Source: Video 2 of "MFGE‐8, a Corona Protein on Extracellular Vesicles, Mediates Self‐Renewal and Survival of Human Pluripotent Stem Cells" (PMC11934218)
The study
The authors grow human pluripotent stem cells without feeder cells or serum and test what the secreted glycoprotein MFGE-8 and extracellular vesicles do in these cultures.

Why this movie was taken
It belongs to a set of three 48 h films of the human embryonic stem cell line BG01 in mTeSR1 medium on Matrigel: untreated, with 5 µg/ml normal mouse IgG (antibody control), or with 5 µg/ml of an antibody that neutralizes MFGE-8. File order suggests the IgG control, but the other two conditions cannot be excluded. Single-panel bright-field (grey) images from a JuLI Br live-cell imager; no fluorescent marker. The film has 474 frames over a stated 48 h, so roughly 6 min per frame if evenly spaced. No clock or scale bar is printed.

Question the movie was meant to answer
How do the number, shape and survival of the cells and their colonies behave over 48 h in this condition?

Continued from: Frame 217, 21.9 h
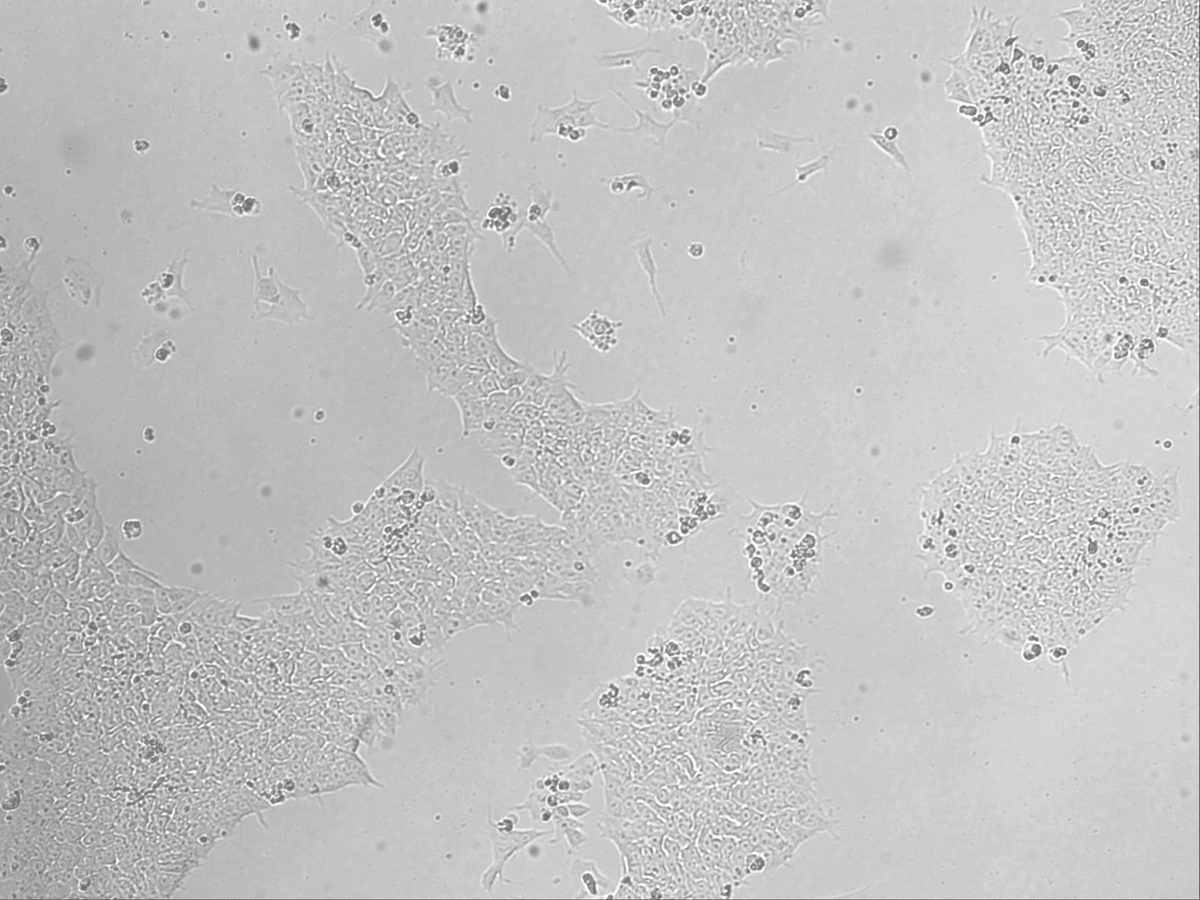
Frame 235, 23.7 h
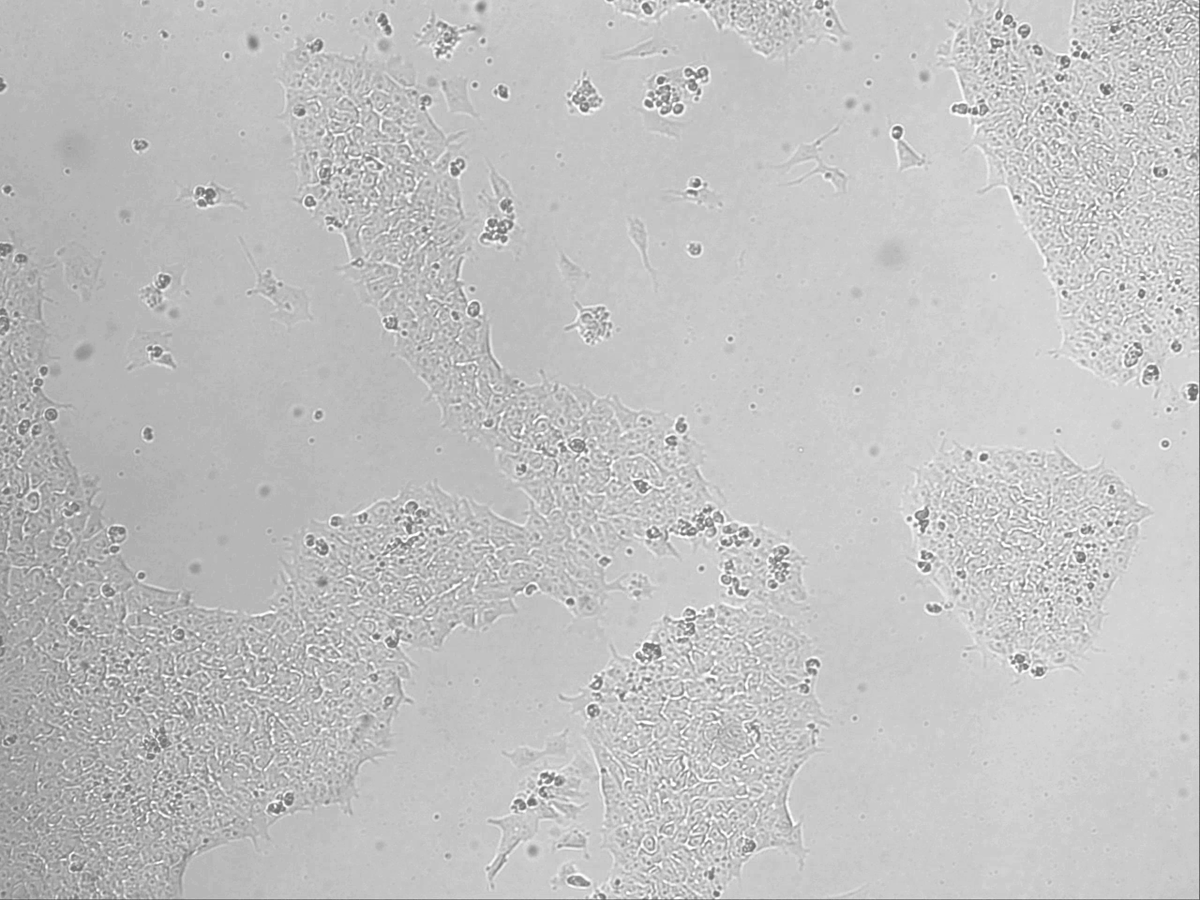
The joined colonies are drawing tighter while stragglers are either recruited or lose their grip. The small island completes its approach to the upper-left colony, meeting it at about 23.1 h through a join crowded with dark bodies, and now sits at the brink of the bottom-centre colony too. Debris at the margin evidently does not block contact between living sheets. The oval colony pulls in its upward spike and fills much of its notch against the upper-left colony, probably by junction growth and actomyosin tension.

The lower right-hand colony draws in its upper and outer margins between anchored corners, ending slightly smaller, while the upper-right colony straightens its left edge as a side process retracts. Such losses of area are contraction, not evidence of cell loss.

Between the upper colonies, a flat, spiky cell carrying dark bodies collapses into a compact lobed cluster by 23.7 h. The collapse takes no longer than one sampling step of about 0.6 h and could be early apoptosis or reversible, myosin-driven blebbing. The divided, blebbing pair below it now sends out two thin processes, so at least one daughter is alive and gripping the matrix again.

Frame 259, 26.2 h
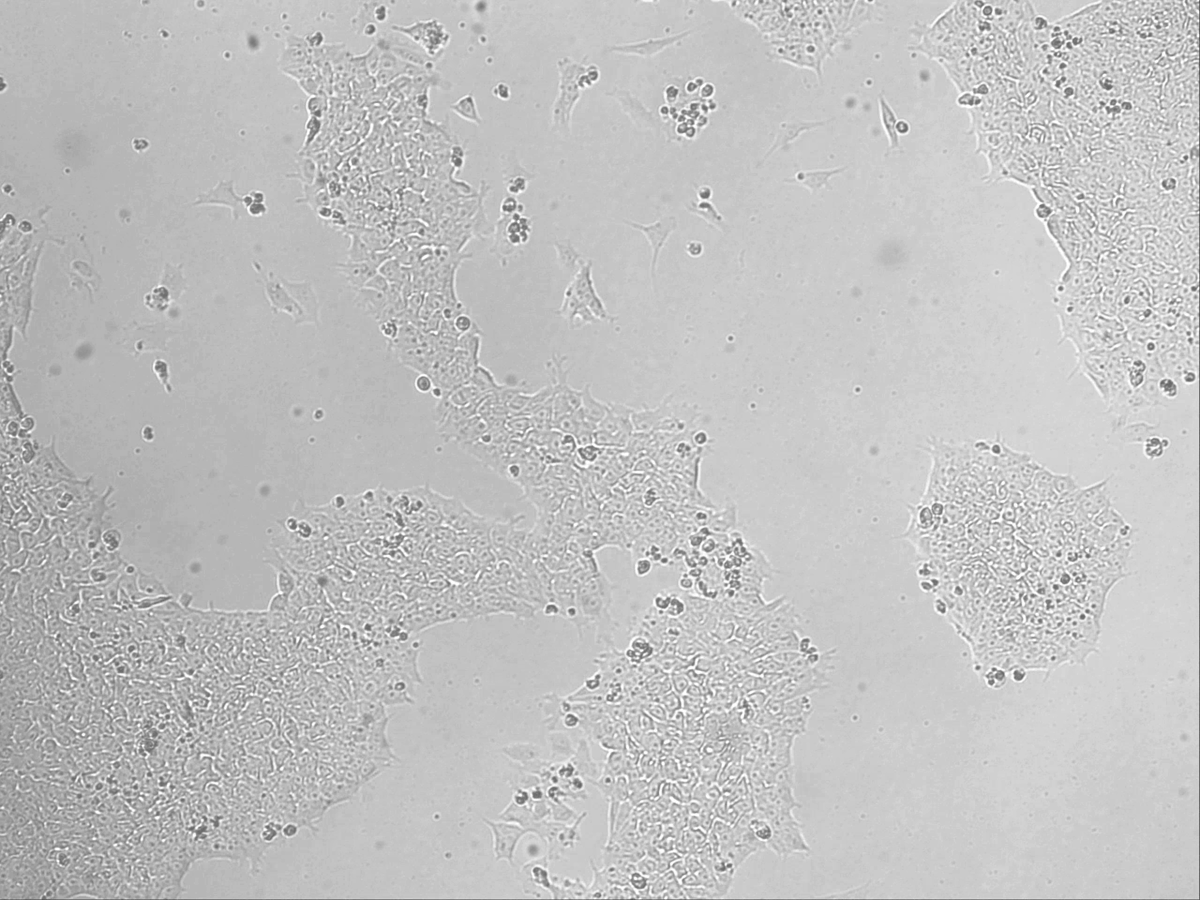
The small island completes its role as a bridge, joining the upper-left colony to the bottom-centre one by about 24.6 to 25 h. Its dark bodies then crowd onto the junction, probably drawn together as actomyosin tension compacts the living cells beneath; local death could add to them, and engulfment is not shown. The join is still under strain, since a notch reopens along its outer side by 26.2 h. Flat processes from the upper-left side now nearly enclose a bare gap behind it.

Both lobed clusters between the upper colonies respread. The divided pair turns star-shaped by about 25 h and is a broad, flat patch with several nucleoli by 26.2 h, while the upper cell elongates with its dark bodies at one end. Neither was a completed apoptosis. This matches the reversible, myosin-driven blebbing described in hESCs, which stops when they attach and spread (PMC6414319), though that work followed freshly plated cells and the mechanism here is inferred. The pair blebbed for about 5 h and still recovered.

The left sheet withdraws its upper margin as the upper-right colony spreads at its upper corner, so covered area hardly changes over this interval and stays near 45% of the field.

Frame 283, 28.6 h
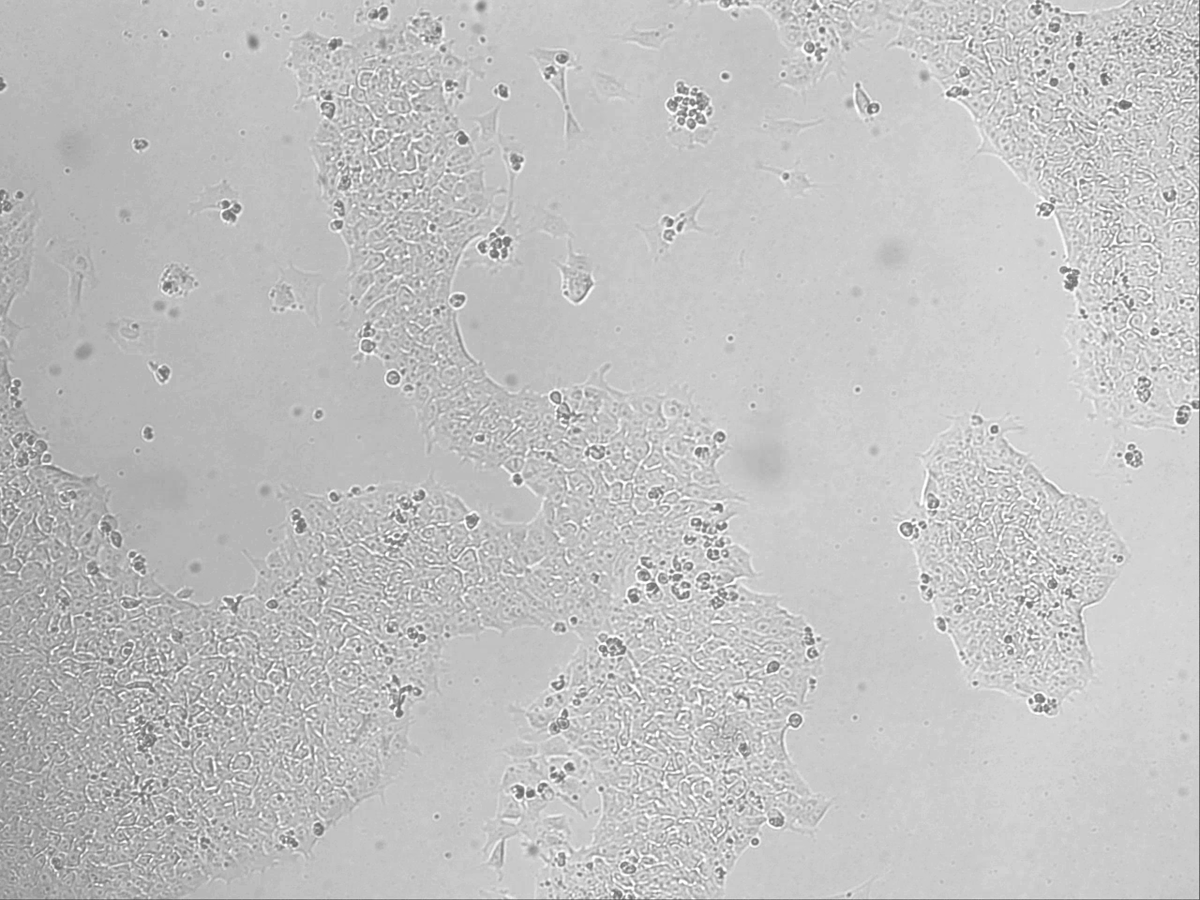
The living sheets are knitting into a nearly continuous layer. The bare gap beside the bottom-centre junction narrows to a pocket by 27.0 h and is covered by about 27.4 h, so the strain I described did not break the join. Advancing protrusions followed by E-cadherin contact and actomyosin tension probably closed it. At the top, the central colony fuses with the upper-right one by about 28.2 h, reversing its earlier retraction.

The dark bodies crowded on the junction loosen into a broader scatter, as expected if sheet movement carries them on its surface; clearance is not evident. On the bottom-centre colony's outer margin, an edge cell is dark and angular by 27.4 h, then rounds up; division or death could follow.

The lower right-hand colony stays separate and draws its outer margin inward. Left of the upper-left colony, two spread cell groups become lobed, but earlier recoveries make death unsafe to call. Joining again outpaces any proof of growth.

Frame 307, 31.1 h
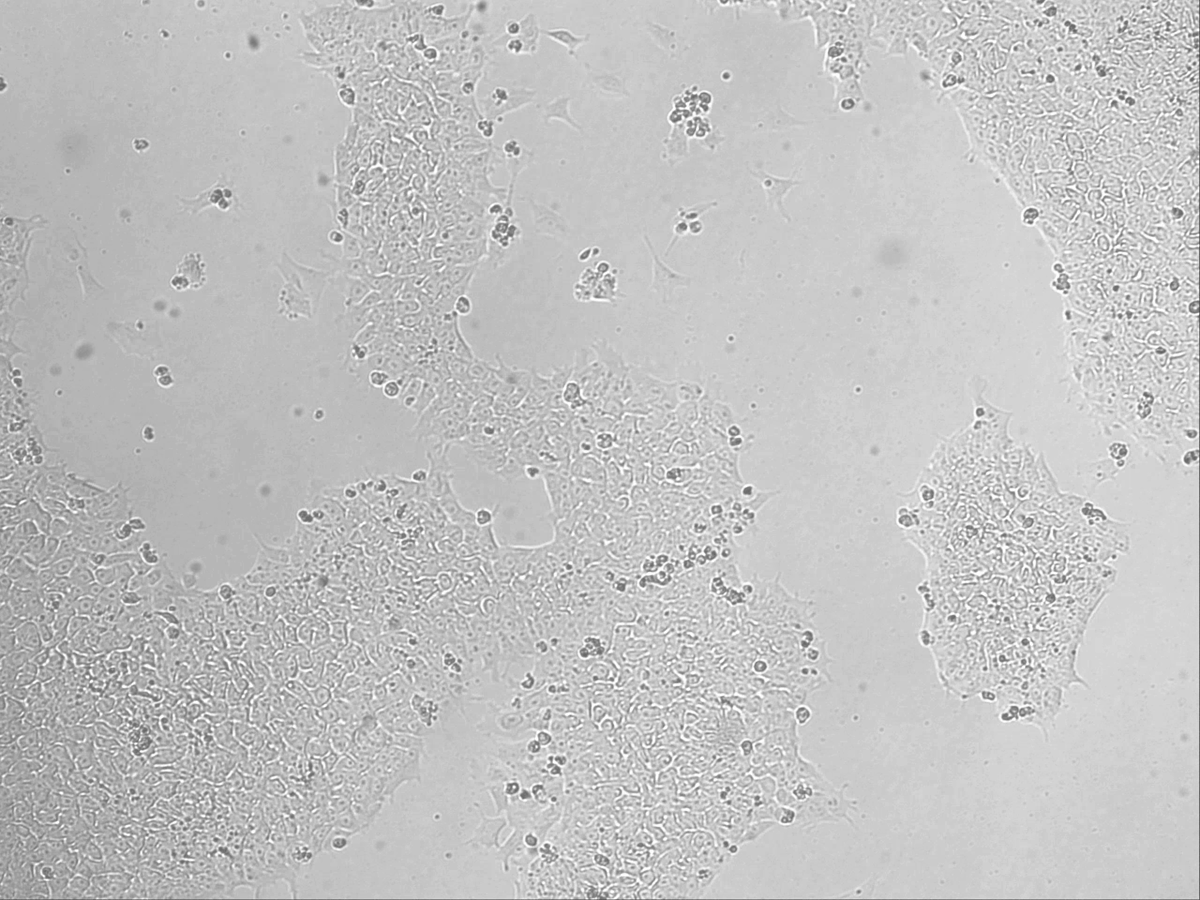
The living sheets keep zipping together, while tension opens new edges elsewhere. The long left sheet and bottom-centre colony close the upper end of the cleft between them, probably as edge protrusions meet and E-cadherin junctions extend from the existing join. Above it, the oval colony's pointed process approaches the upper-left colony and may touch it, nearly enclosing a pocket. The pocket's straight inner margin suggests an actomyosin cable between anchored corners.

The lower right-hand colony reverses its inward pull: its outer notch fills by about 30.6 h, then a flat process extends from its top by 31.1 h. The upper colony also reaches a spindle-shaped straggler at about 29.8 h and appears to recruit it.

Between the upper colonies, the respread daughter pair contracts again and is lobed by about 29.2 h. From 29.8 h dark, rounded bodies appear on it, and two lie free beside it by 31.1 h. They are shed blebs or fragments of a dying daughter, while the rest puts out a flat edge. Left of the upper-left colony, one lobed group now has a spread, spiky margin. The rounded body on the bottom-centre margin persists, making ordinary mitosis less likely. The sheets cover about 53% of the field; engulfment is not seen.

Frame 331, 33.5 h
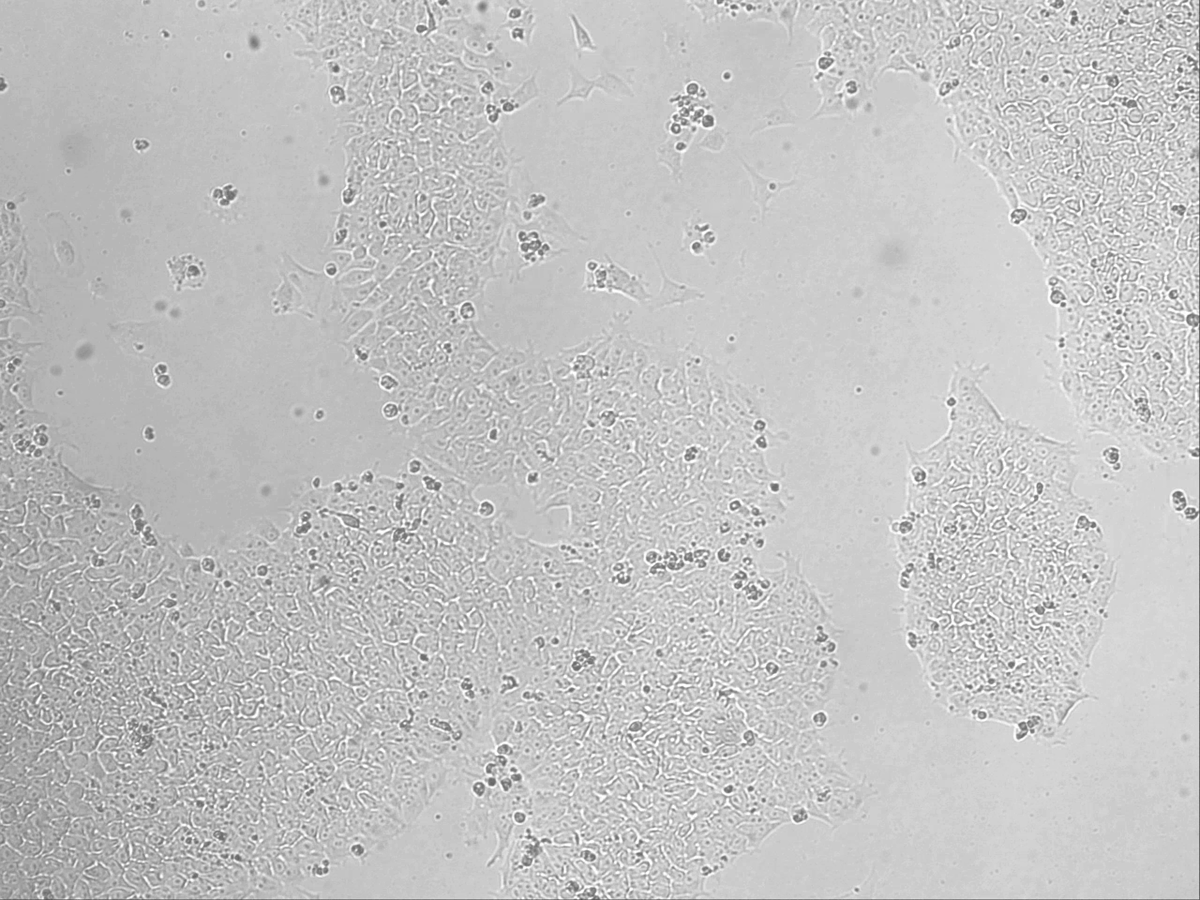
The living sheets are closing their internal gaps and advancing on several outer margins at once. The upper-left and oval colonies are now broadly joined, and the pocket between them shrinks to a small notch by 33.1 h. Protrusion from its rim, followed by junction formation and actomyosin tension, probably closes it. The left and bottom-centre sheets likewise zip further down their cleft, while both also push into bare matrix. Because cells stay closely packed, division may contribute, but I see no clear mitoses.

The lower right-hand colony rounds its outer margin, shifts toward the bottom-centre colony and broadens its upper process, leaving a very narrow gap to the upper-right colony. Inside it, a dark body lengthens into a streak by 32.3 h and largely shortens by 33.5 h, probably debris squeezed between cells; extrusion is possible.

A lobed cluster between the upper colonies respreads by 33.1 h, again reversible rounding. Another cell and the star-shaped cell farther left compact; their fate is open.

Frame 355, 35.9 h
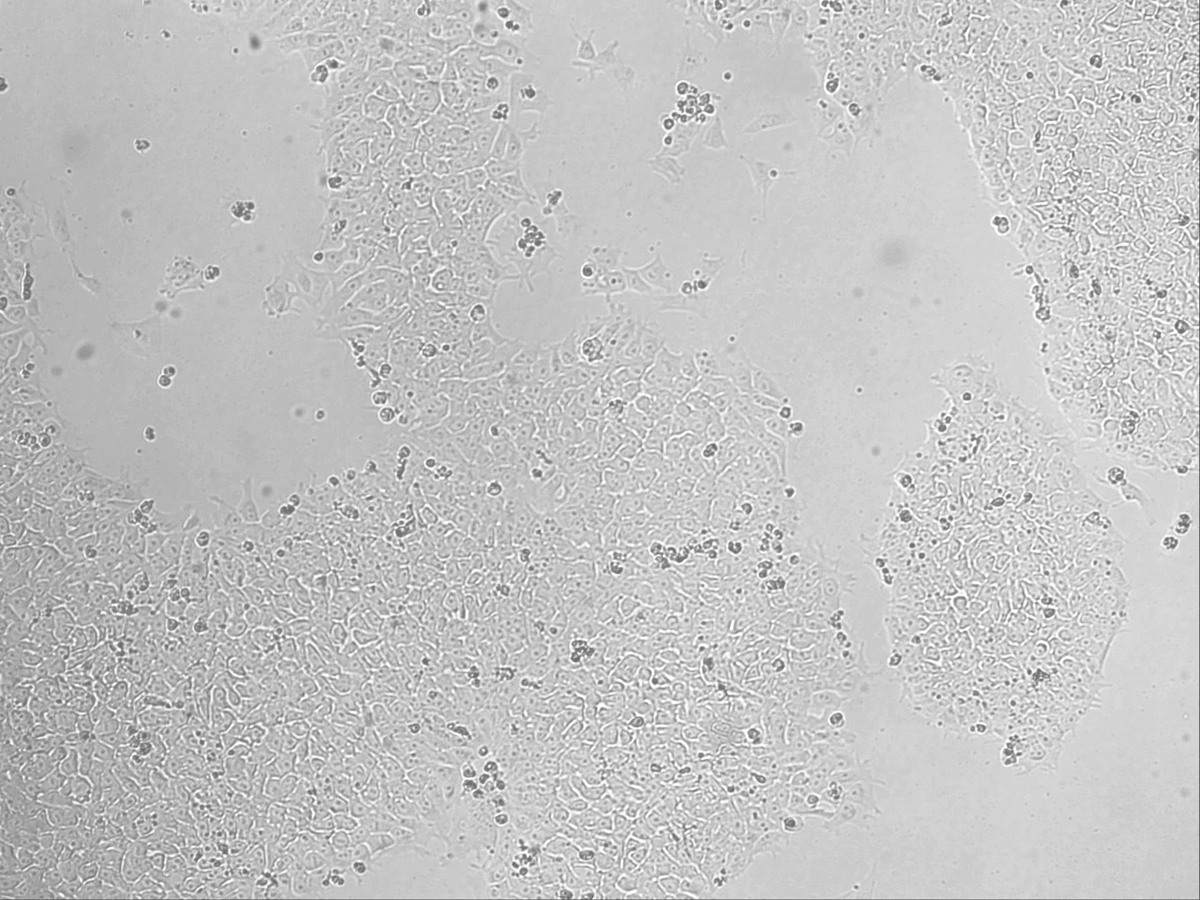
The colonies are expanding on several fronts at once, with little matching retraction. The lower right-hand colony spreads from about 34.3 h onward, filling the hollow shoulder beside its pointed upper process. It now appears to touch the upper-right colony through flat protrusions that reach across from about 35.5 h, and only a sliver separates it from the bottom-centre sheet. The upper-left colony also widens. Since interiors stay closely packed, division probably now adds to spreading, though flattening could still contribute.

The notch between the oval and upper-left colonies is covered, and the left and bottom-centre sheets have nearly sealed their cleft, consistent with protrusion, junction formation and tension.

Dark bodies collect where the lower right-hand colony's shoulder filled in, from sweeping or local death. Beside its new contact, a previously isolated lobed body now sits on a flat, tapered cell, which either left the colony edge or respread. Between the upper colonies, the compacted cell has respread next to a neighbouring group, so it was not dying. Farther left, the compact cluster shifts but stays rounded.

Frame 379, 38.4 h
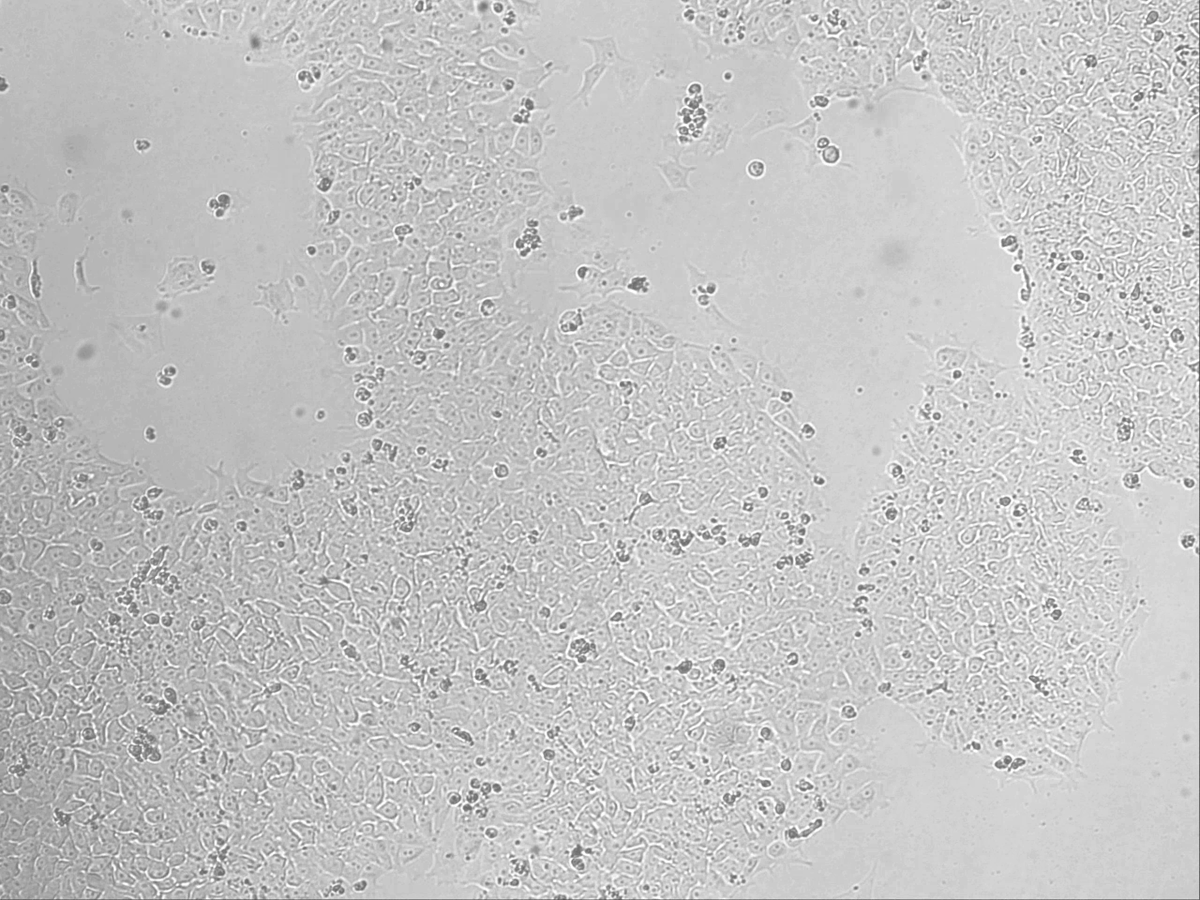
The last large separate colony is now knitting into its neighbours. The lower right-hand colony and bottom-centre sheet bridge through flat protrusions at about 36.7 h, enclosing a narrow slit that they close by about 38 h. The same colony also seals much of its boundary with the upper-right colony, and the tapered straggler there appears to be absorbed. Probably E-cadherin junctions extend from the first contacts while protrusions cover the remaining matrix. Dark bodies once on opposing margins now line the new seam, so some of this clustering is transport, not fresh death.

The upper-left colony widens on both flanks and fills in beside its debris-bearing group. Coverage increases while interiors stay packed, strengthening the case for division alongside flattening.

The top colony instead withdraws its lower tip, leaving a smooth arc toward the upper-right colony that suggests cortical tension. Two smooth, round cells appear near it by 38.0 h, one probably the former star-shaped cell; mitosis, detachment and early death all remain possible.

